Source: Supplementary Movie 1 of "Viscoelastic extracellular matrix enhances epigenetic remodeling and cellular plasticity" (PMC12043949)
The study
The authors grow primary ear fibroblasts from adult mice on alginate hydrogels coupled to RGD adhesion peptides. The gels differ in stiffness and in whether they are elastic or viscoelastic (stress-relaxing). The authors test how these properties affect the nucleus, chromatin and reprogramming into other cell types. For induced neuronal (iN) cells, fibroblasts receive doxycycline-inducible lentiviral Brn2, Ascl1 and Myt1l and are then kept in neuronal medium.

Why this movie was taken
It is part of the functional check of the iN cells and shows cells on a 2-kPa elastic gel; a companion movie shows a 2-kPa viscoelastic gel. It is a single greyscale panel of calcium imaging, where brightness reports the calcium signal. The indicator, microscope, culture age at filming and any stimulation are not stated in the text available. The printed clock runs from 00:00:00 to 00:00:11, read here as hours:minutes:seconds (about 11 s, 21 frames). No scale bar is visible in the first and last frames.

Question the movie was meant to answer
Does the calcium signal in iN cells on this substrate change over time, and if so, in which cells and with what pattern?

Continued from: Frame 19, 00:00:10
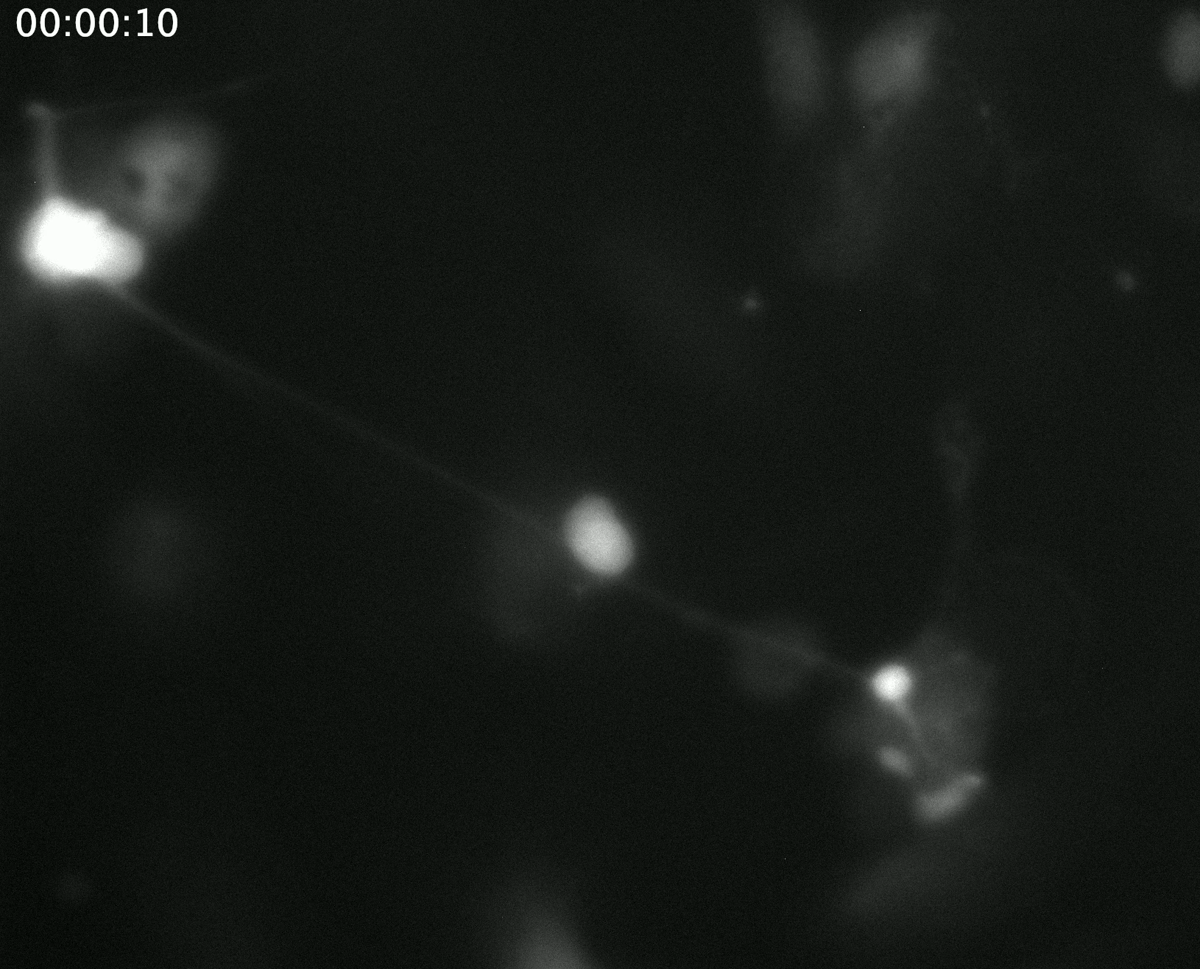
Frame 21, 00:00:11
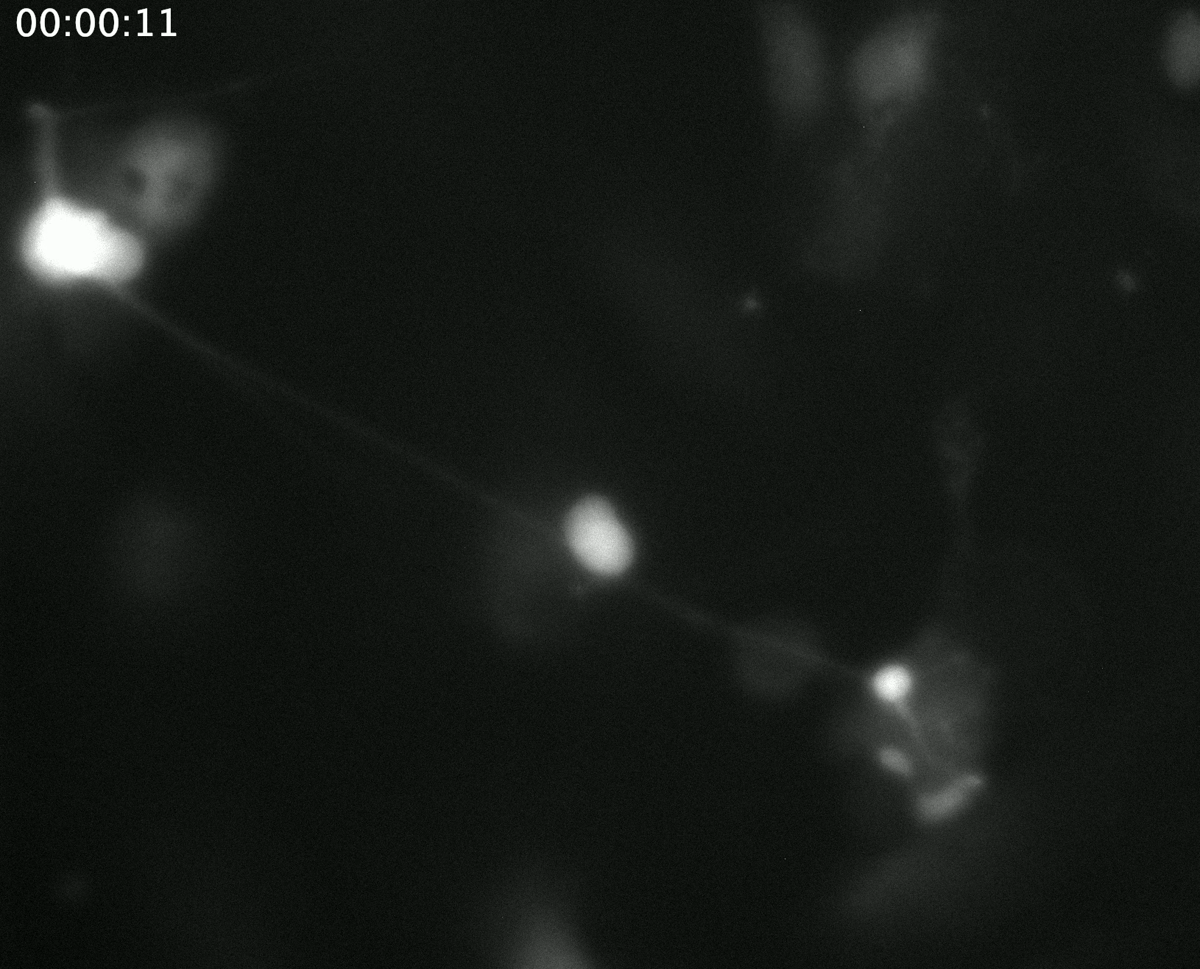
The oval cell starts a third calcium transient as the film closes, again at the pole nearer the bright soma. That pole rises by about 15% near 10.6 s, 3.9 s after its previous onset, and the far pole follows in the last frame. The same starting side and similar spacing suggest a repeating process within or driving this cell, such as slow pacemaker firing or cycles of store release; the film cannot choose between them. The smaller patch near the small round body brightens by about 4-5% at the same time, too weakly to establish a link.

The neuron-like cell is in the tail of its recovery. Its neurite is at rest, while its soma's saturated area and lobe are still shrinking back, with perhaps a tenth of the lobe's rise remaining. It shows no second transient and no response to the oval cell's event before the film ends.

Two cells have thus been active on different schedules. Neither shows proof of a synapse, and neither can reveal an effect of the elastic gel without comparison.

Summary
The film follows fibroblasts driven toward a neuronal fate on a 2-kPa elastic gel, with brightness reporting calcium. In excitable cells generally, depolarisation opens calcium channels, then pumps, exchangers and internal stores remove the calcium more slowly. Two cells are clearly active. The oval cell on the neurite's path fires three transients, beginning at about 2.2, 6.7 and 10.6 s, the first raising its signal by about a fifth. The second and third start at the pole nearer the bright soma and reach the far pole about half a second later; the far pole also recovers more slowly. The neuron-like cell is quiet until about 7.8 s, when its whole long neurite, including the thread beyond the oval cell, brightens by roughly 40% within one frame of about 0.56 s, and its soma's saturated area expands. The neurite recovers by about 10 s, the soma more slowly. The fast rise and slower fall fit one or a few action potentials, but voltage was not recorded and the indicator may lengthen the decline.

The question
Yes, calcium changes over time, with different patterns in two cells: repeated transients about 4 s apart in the oval cell and a single transient in the neuron-like cell. The 1, 2 and 3 s frames show the first event in the oval cell; the 6, 7 and 10 s frames show before, during and after in the neurite. The touching dim cell and most other neighbours show no clear event; a small patch and a blurred area near the small round body change slightly, with unclear meaning. The movie answers partly. Soma saturation hides one amplitude, two intervals are too few to establish a rhythm, and stimulation is not stated. It supports excitability, most strongly in the neuron-like cell, but does not prove action potentials or synapses, or show an effect of the gel.

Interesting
First, the distal thread brightens with the soma. Diffusing calcium would be too slow over such a length, so the neurite probably conducts an electrical signal. I am fairly confident, because the thread rises and falls with the neurite. Fast imaging with tetrodotoxin or cadmium, plus a single-cell fill, would test this.

Second, the oval cell and the neurite lie together yet are not locked. No neurite change accompanies the oval cell's three onsets, and the oval cell keeps recovering while the neurite fires. I think they are separate, uncoupled cells, with moderate confidence; the neuron's event about 1 s after the oval cell's second onset could be chance. Longer recording and paired patch clamp would test coupling.

Third, calcium rises late and clears slowly at one pole of the oval cell. In cultured hippocampal neurons, nuclear calcium lags the submembrane rise, with peak flux about 0.6 s against 0.2 s after onset (PMC9795003), so that pole may hold the nucleus. Two abutting cells are the alternative; my confidence is low. A nuclear stain with faster imaging would decide.

